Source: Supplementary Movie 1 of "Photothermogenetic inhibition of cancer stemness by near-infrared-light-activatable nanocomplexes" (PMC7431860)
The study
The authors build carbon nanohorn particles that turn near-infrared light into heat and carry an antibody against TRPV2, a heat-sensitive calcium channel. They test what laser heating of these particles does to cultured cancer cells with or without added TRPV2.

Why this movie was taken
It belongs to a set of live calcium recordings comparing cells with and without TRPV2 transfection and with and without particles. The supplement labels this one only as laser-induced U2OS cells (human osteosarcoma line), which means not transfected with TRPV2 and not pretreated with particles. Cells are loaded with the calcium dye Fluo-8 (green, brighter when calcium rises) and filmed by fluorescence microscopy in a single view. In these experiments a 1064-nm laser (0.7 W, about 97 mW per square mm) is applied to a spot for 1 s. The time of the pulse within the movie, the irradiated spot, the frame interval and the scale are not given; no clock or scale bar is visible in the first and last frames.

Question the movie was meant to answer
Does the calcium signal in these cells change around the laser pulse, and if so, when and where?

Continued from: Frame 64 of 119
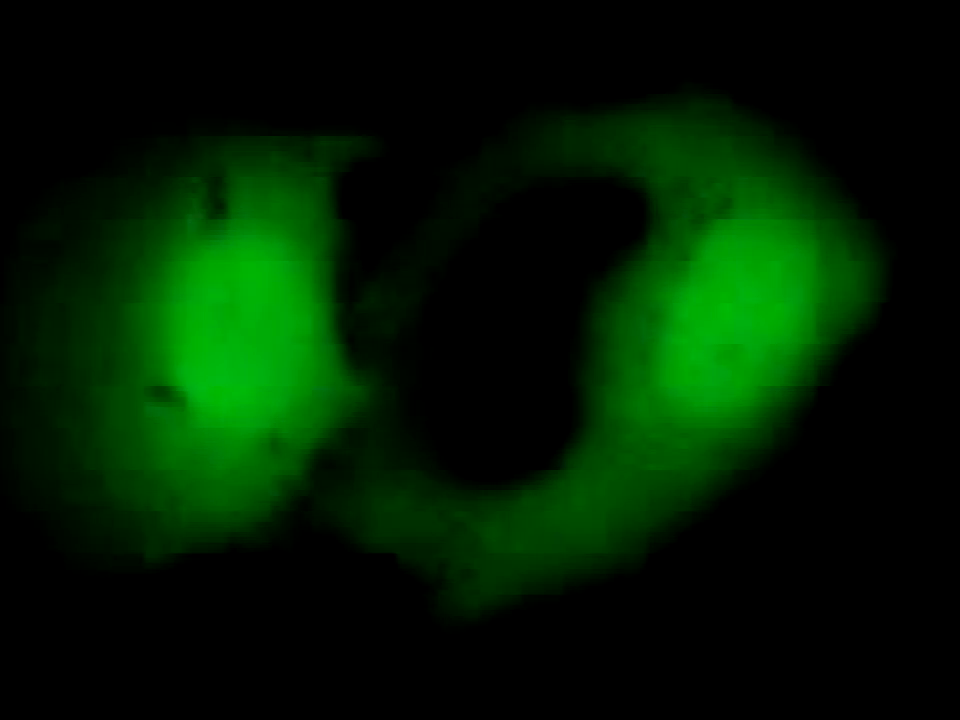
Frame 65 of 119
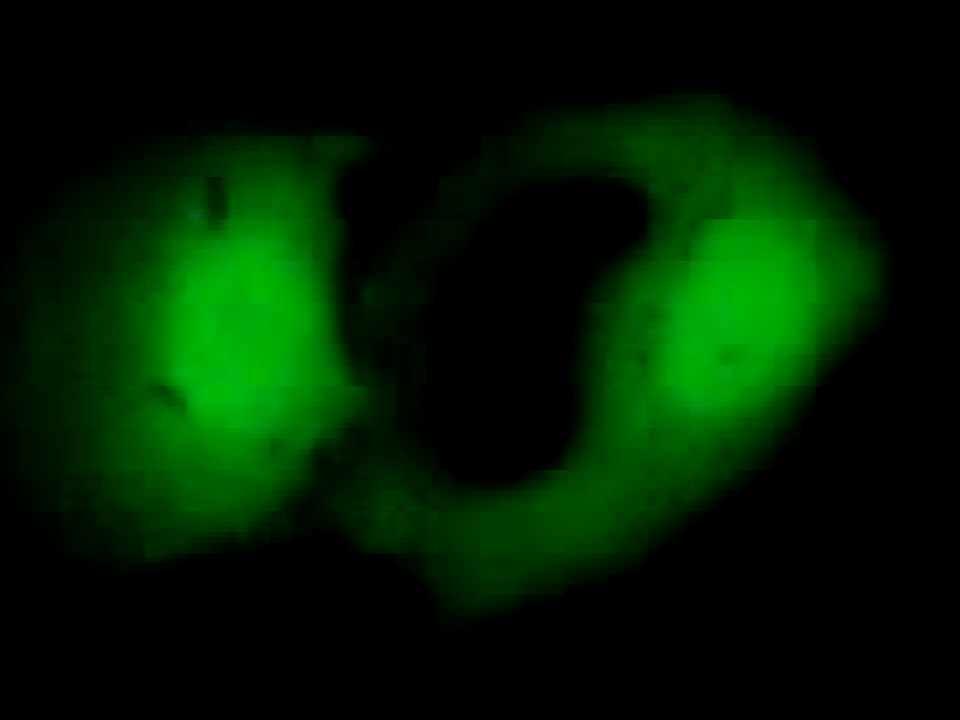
Neither U2OS cell changes its cytosolic calcium from frame 64 to 65: Fluo-8 stays level in the ovals and perinuclear cytoplasm, with no local rise or wave, so entry and removal are probably still balanced.

In the curved cell, the cluster of dark spots beside the oval blurs in this one step, while its probable nucleolus sharpens in the same place. The spots' positions remain darker than the cytoplasm around them, so the structures have not gone. A calcium rise that masked them should brighten that cytoplasm, which it does not. Compression explains the blur, and several dye-poor vesicles or vacuoles remain plausible. The arm beside the gap also loses its smooth, continuous look without a clear, sustained loss of signal, so it shows neither retraction nor dye leakage.

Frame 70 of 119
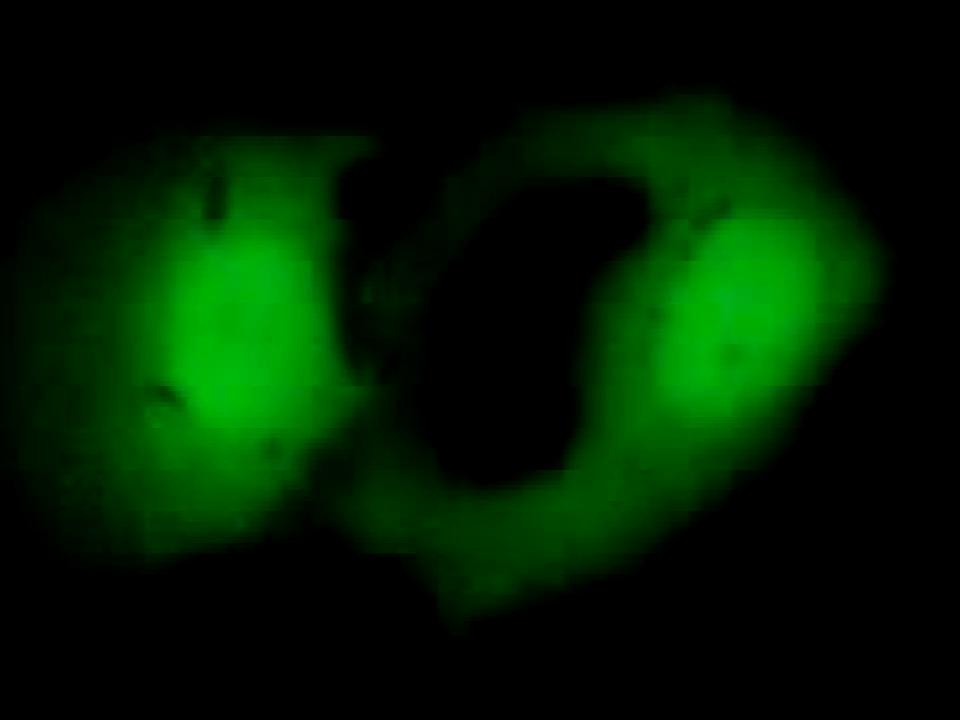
Both U2OS cells keep cytosolic calcium level from frame 65 to 70: Fluo-8 holds its brightness in the ovals, perinuclear cytoplasm and arms, with no spreading rise, so influx and pumping probably remain balanced.

In the curved cell, the dye-poor cluster beside the oval looks clearer by frame 67 and clear by 69, in its earlier place. This supports lasting structures that compression blurs and reveals, probably organelles or vacuoles that exclude dye, although their number remains unresolved. The small dark spot below the broad cell's oval also stays in place throughout, which fits the same kind of structure.

A faint brighter fleck appears beside the broad cell's slit-like dark patch at frames 69 and 70. A local ER calcium release could look like this, but the fleck is small, does not spread and is no stronger than earlier compression texture, so I do not count it as a response. No delayed calcium rise has followed the dip of frames 30 to 52.

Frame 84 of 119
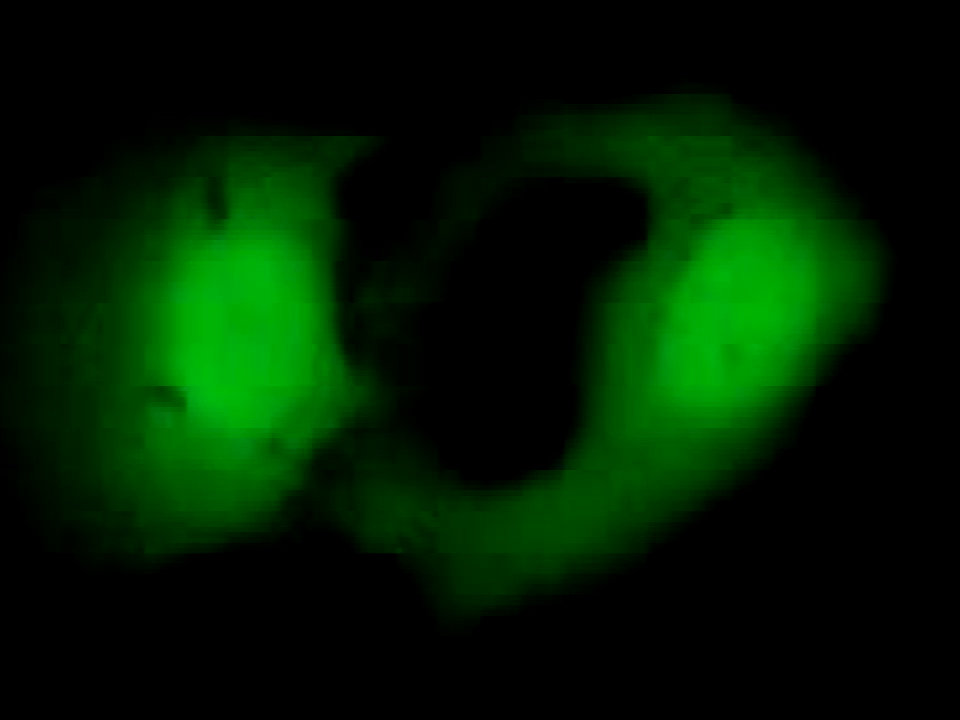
Both U2OS cells keep cytosolic calcium nearly level from frame 70 to 84: Fluo-8 creeps up to about 1% above its starting level in both cells, too little and too evenly to call a calcium response, and no rise spreads. Fluo-8 binds calcium with a reported affinity of 389 nM (PMC4078004), so at a typical resting level of about 100 nM most of the dye would be calcium-free, with room to brighten. The nearly flat signal is therefore unlikely to reflect saturated dye, and sustained channel entry or a large store release should have shown.

The faint fleck beside the broad cell's slit-like dark patch weakens by frame 75 and is faintly back at 84 without spreading, which fits compression better than repeated ER release. The dark spot below that cell's oval blurs around frames 77 to 79, then returns in place, again fitting a lasting dye-poor organelle or vacuole.

Neither cell blebs, retracts or loses dye. If the earlier dip was a 1-s pulse, more than a second of quiet has now followed it.

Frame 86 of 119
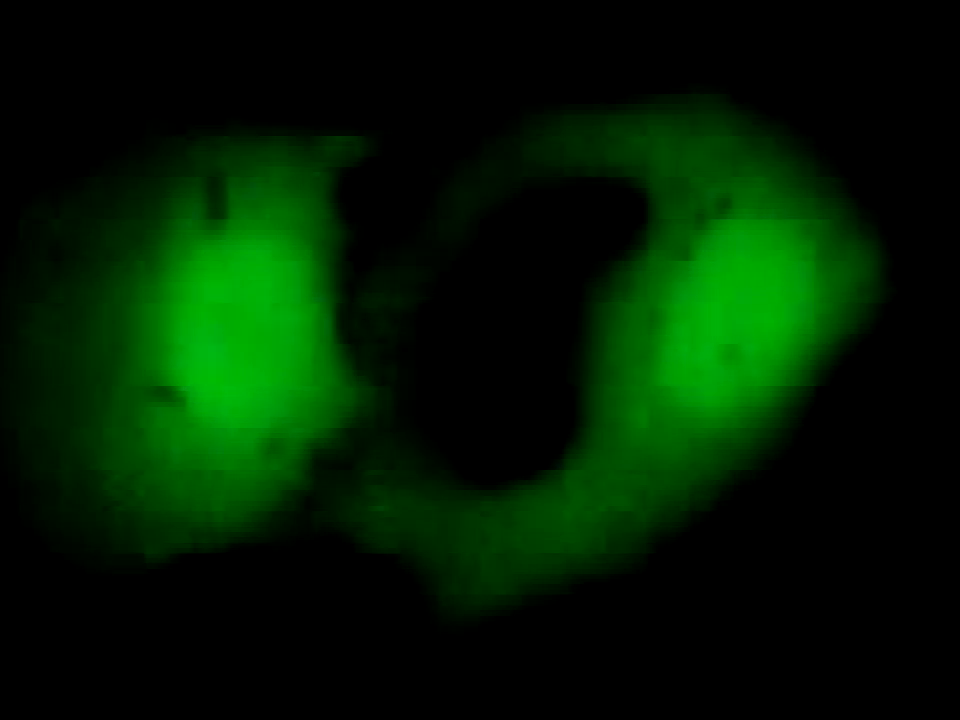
The curved cell dims by about 1% at frame 86, while the broad cell has barely changed; until then both hold the level of frame 84. No region brightens or sends out a wave, so this is not calcium entry or store release. The step resembles the onset of the earlier dip and could be a second warming of the dye, but one frame, in one cell, cannot show that.

The faint fleck beside the broad cell's slit-like dark patch is no longer distinct, which further weakens a local ER release there. In the curved cell, the dye-poor region beside the oval and the probable nucleolus stand out more clearly in their earlier places, again fitting lasting structures rather than new vacuoles. The broad cell's thin margin looks slightly grainier, but no more than in earlier images, so it does not show calcium entry at the cell edge.

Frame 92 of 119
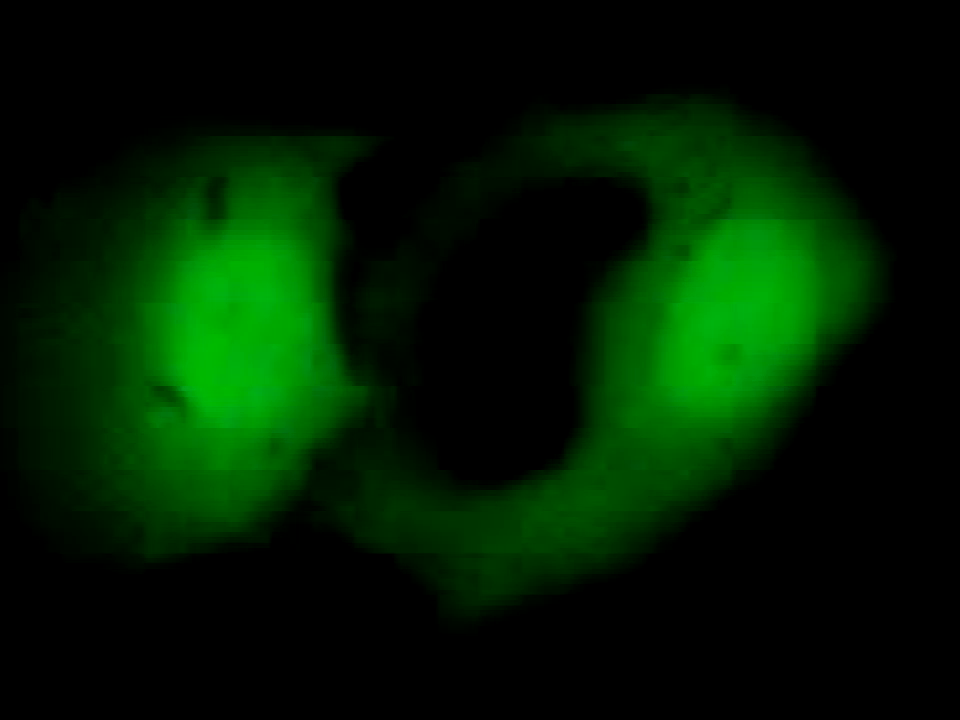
Both U2OS cells dim together a second time: by frame 87 Fluo-8 has dropped in the broad cell as well, and by frame 92 both are about 0.6 to 0.8% below their starting level, or 1.2 to 1.7% below frame 85. As in the dip of frames 30 to 52, the fall covers ovals, perinuclear cytoplasm and margins and no wave starts. A second laser pulse that warms the dye is the likeliest reading, with a focus or lamp change as the alternative. Repeating the effect without any brightening strengthens the view that this exposure opens no calcium path in these cells.

In the broad cell, the fleck beside the slit-like dark patch returns by frame 87 and is clearest at 91, but the spot is no brighter than that site was earlier, so compression explains it better than calcium release or a dye-loaded organelle.

In the curved cell, the dye-poor region beside the oval resolves again into several small dark spots at frame 92, much as at frame 64. A cluster of vesicles or vacuoles is therefore more plausible, but nothing shows that they are newly formed.

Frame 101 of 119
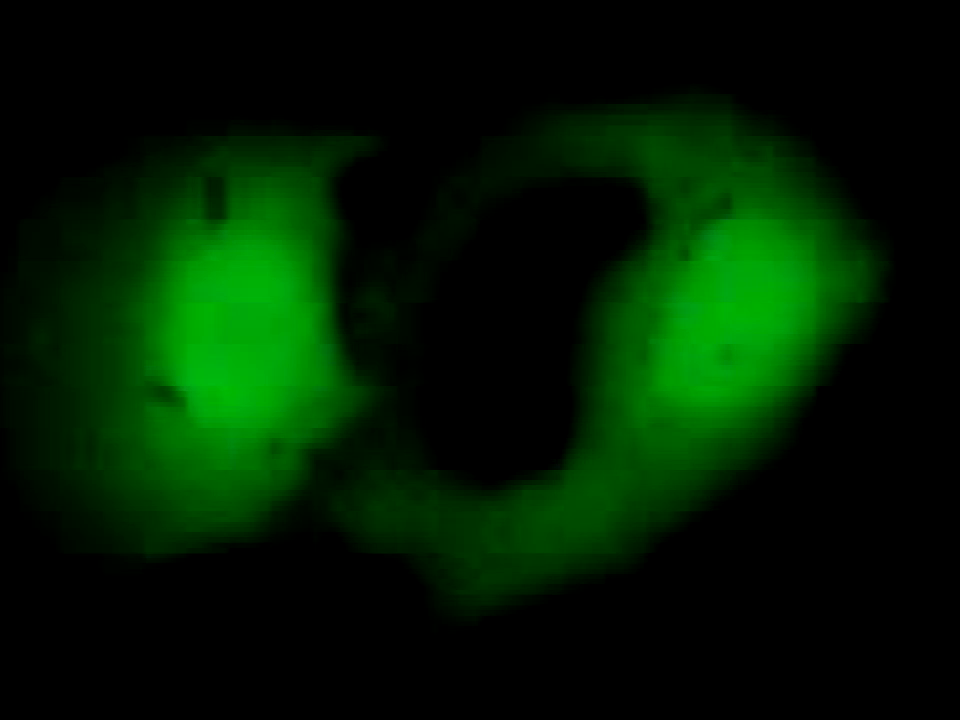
Both U2OS cells stay in the second dim state from frame 92 to 101: Fluo-8 sinks a little further, to about 0.9 to 1.4% below the starting level, in ovals, perinuclear cytoplasm and margins alike. No region brightens, so even while the dye is probably being warmed, neither cell shows calcium entry or a store release. The cells also keep their outlines, without blebbing or retraction, so nothing suggests a membrane tear.

In the broad cell, the fleck beside the slit-like dark patch weakens at frame 95, is sharp at 97 and is gone at 98, while the cytoplasm around it stays level. A lasting dye-loaded organelle should not come and go this abruptly, so compression remains the better reading. The dark spot below the oval blurs at 97 and 98, then returns in place, which still fits a dye-poor organelle or vacuole.

The curved cell's probable nucleolus and dye-poor region keep their places.

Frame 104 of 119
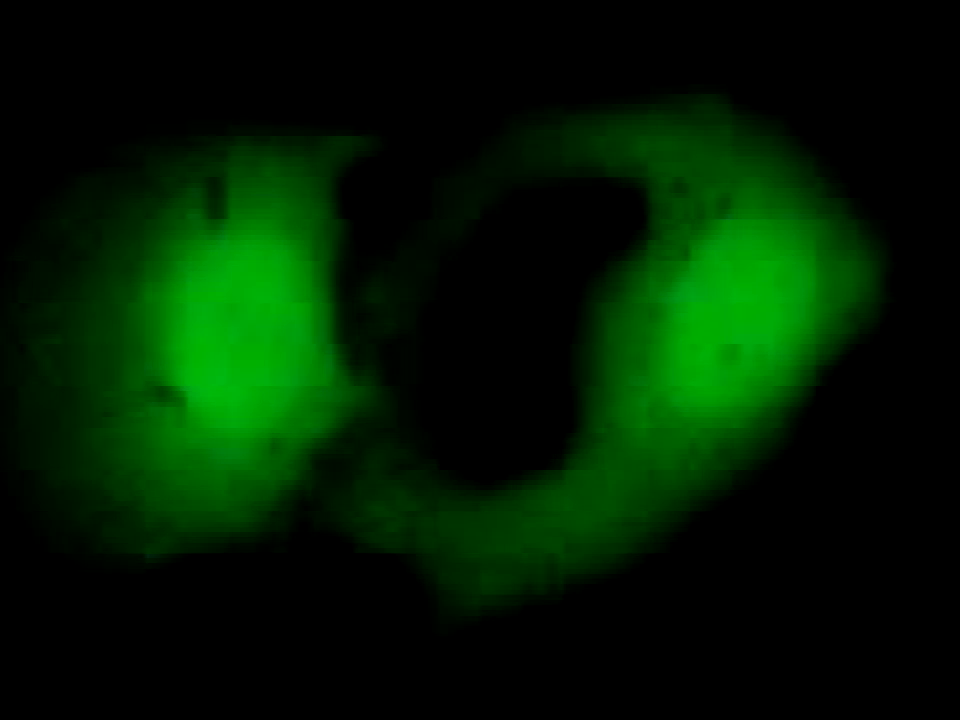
Both U2OS cells remain in the second dim state from frame 101 to 104, with Fluo-8 about 1% below its starting level and no spreading rise. No brightening accompanies the dip, so any warming is still causing no detectable calcium entry or ER release. The fine texture that changes at frame 104 is redrawn across both cells without brightening the cytoplasm, which fits compression rather than calcium.

In the curved cell, the dye-poor region beside the oval again resolves into several small dark spots, as at frames 64 and 92. This third return in the same place makes a lasting cluster of dye-excluding vesicles or vacuoles more likely, and argues against vacuoles newly formed by stress. In the broad cell, the dim spot inside the oval is faintly visible at frames 103 and 104, so a nucleolus there stays possible but unproven.

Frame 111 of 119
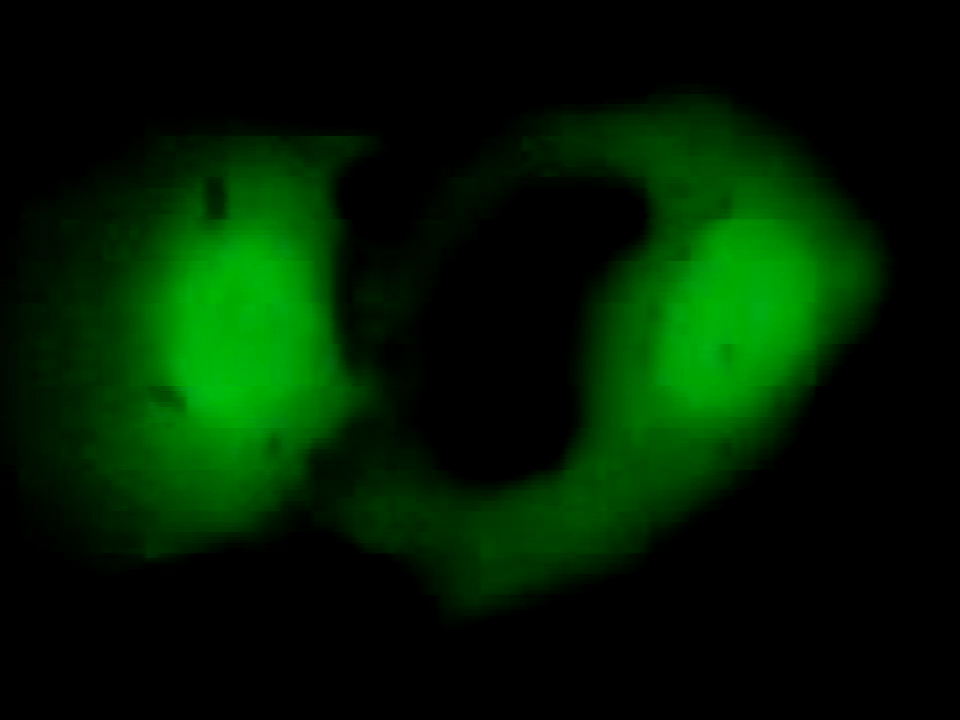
Both U2OS cells recover from the second dip between frames 104 and 111: Fluo-8 returns to its starting level in both by frame 111. This dip has lasted about 24 frames, nearly the same as the first, which fits a second pulse of the same length. Again the fall reverses fully and leaves no calcium rise.

Added TRPV2 is not the only route by which heat can raise calcium, and the ER release seen elsewhere comes as the cell cools again (PMC9371657). Neither cell shows such a burst in the 33 frames between the dips or so far after the second. The pulses therefore probably warmed the cells too little to trigger early ER release, although one that takes several seconds to develop could fall outside this recording.

The curved cell's cluster of dark spots blurs again by frame 111, and the broad cell's dark spot below the oval becomes slightly clearer in place. Without any matching calcium change, this fits compression acting on lasting structures.

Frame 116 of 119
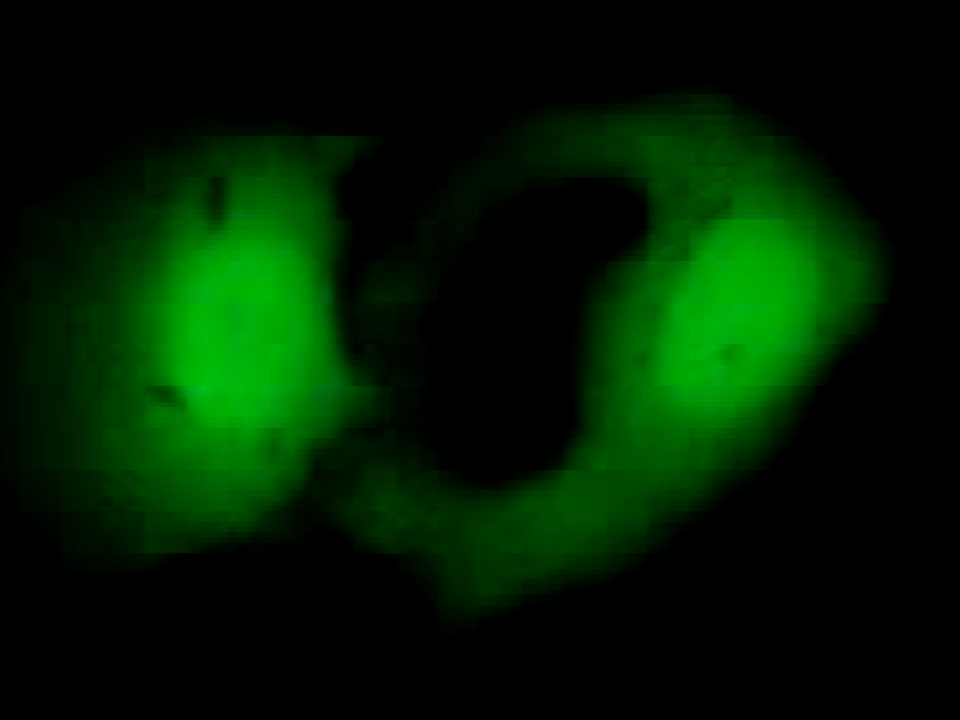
Both U2OS cells settle slightly above their starting brightness from frame 111 to 116: Fluo-8 drifts up to about 1% above the start, the level reached before the second dip, with no spreading rise and no dye loss. This small, even drift in both cells is not a calcium response. Two probable pulses have now passed, so heating without nanohorns or added TRPV2 was probably too weak to cause prompt channel entry, ER release or membrane damage.

That conclusion has a limit. Neither cell has shown a calcium rise at any point, so the movie contains no proof that their dye could report one. My argument at frame 84 that the dye had room to brighten assumed a normal resting level. A stimulus known to raise calcium, such as an ionophore, would test this. Only a few frames have followed the second dip.

The curved cell's cluster of dark spots is clearer at frame 113 and blurred by 116, and the broad cell's spot below the oval fades, both in place, which again fits compression over lasting structures.

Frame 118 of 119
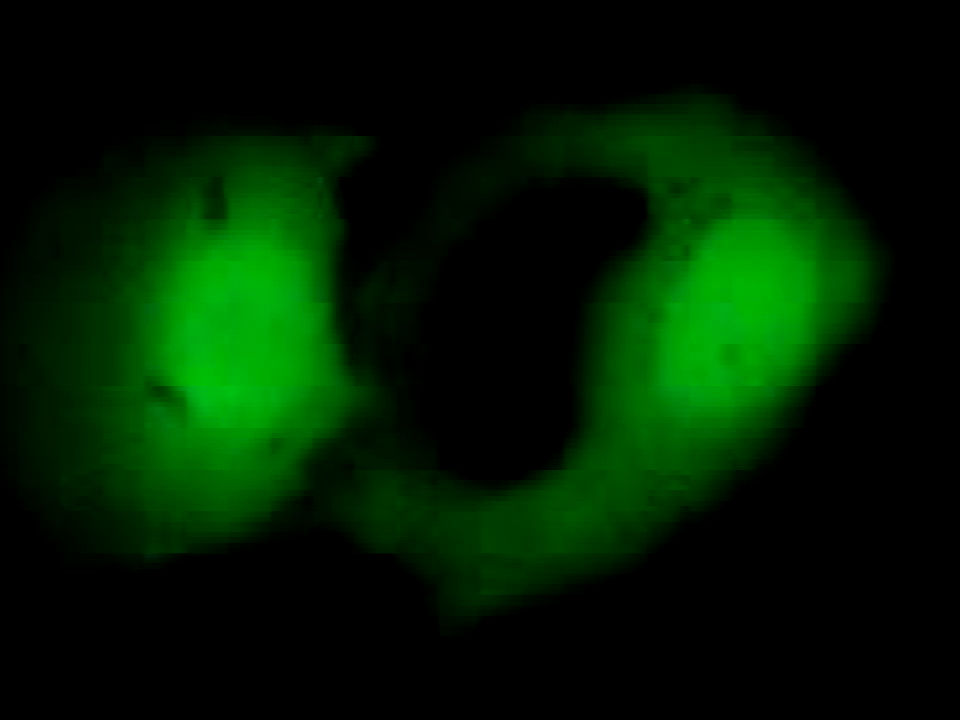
Both U2OS cells end with calcium apparently at rest: from frame 116 to 118 Fluo-8 stays about 1% above its starting level, with no spreading rise and no dye loss. Across the movie both cells dimmed together twice, for about 23 and 24 frames, and recovered each time, but neither brightened in a way that would report calcium entry or store release. That is what weak heating without nanohorns or added TRPV2 would predict. The dips make pulses that missed these cells less likely, although no marker in the movie proves that the laser caused them. It also cannot say which missing component matters; the matched recordings with particles or TRPV2 would have to show that.

In the curved cell, the cluster of dark spots beside the oval resolves again, and in the broad cell the spot below the oval sharpens, both in their earlier places. Dye-excluding vesicles or vacuoles that persisted through the recording remain the likeliest reading, with no sign of new ones forming under stress.

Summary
Two U2OS cells keep cytosolic calcium steady, probably by matching entry through leak pathways with removal by plasma-membrane and ER pumps. Fluo-8 would brighten if channels opened, the ER released its store or the membrane tore, and from frame 1 to 118 no region shows a sustained or spreading rise. Instead both cells dim together twice, by nearly 2% each time relative to the frames around the dip: from about frame 30 to 52 and from about frame 86 to 110. Each dip covers ovals, perinuclear cytoplasm and margins and reverses fully. The likeliest cause is slight laser warming of the dye: the related dye fluo-4 also loses brightness when heated (PMC9371657). Small changes in focus, lamp output or calcium pumping are not excluded. After each recovery both cells end within about 1% of the start, so bleaching and dye loss are minor, and neither cell blebs, retracts or swells. Fine texture is redrawn with every new image and reports compression, not calcium. The curved cell's probable nucleolus and the dye-poor cluster beside its nucleus stay in place throughout.

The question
The calcium-dye signal does change, but downward: two small, reversible dips in both cells at once, with no calcium rise during or after either. The dips probably mark two laser pulses. The study's matched U2OS recordings show the same kind of dip, about 25 frames long. In the one with both particles and TRPV2, one cell roughly doubles its Fluo-8 signal, starting as its quiet neighbour dips; the recordings with only particles or only TRPV2 dip without an obvious rise. So the laser alone appears to warm these untreated cells a little without opening a detectable calcium path. The limits are that nothing in this movie marks the pulse, no irradiated spot is visible, and no positive response proves that these two cells' dye could report a rise. If each dip is a 1-s pulse, the movie lasts about 5 s, with about 1.5 s of follow-up after the first dip and less than half a second after the second, so a slower ER release could be missed.

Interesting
First, the dips suggest that the dye itself reports the heating. I am fairly sure that they are real and moderately sure that heat causes them. Filming a calcium-insensitive temperature-sensitive dye, with the laser timing recorded, would separate warming from a fall in calcium or a focus shift.

Second, the curved cell has a cluster of dye-poor spots beside its probable nucleus. They could be lysosomes, other vacuoles or lipid droplets. I am fairly sure the cluster is real, because the spots keep their places across the movie, but unsure of its identity. LysoTracker and a lipid dye, imaged without compression, would test this.

Third, both probable nuclei look brighter than the surrounding cytoplasm. This could reflect cell thickness, organelle-free space or dye behaviour in the nucleus, rather than higher calcium. Confocal sections with a DNA stain, a calcium-insensitive dye and a nuclear ratiometric sensor would separate these. The absence of spontaneous oscillations and of organelle movement is less puzzling if the recording really lasts only a few seconds; longer, timestamped imaging followed by ATP or an ionophore would test this.

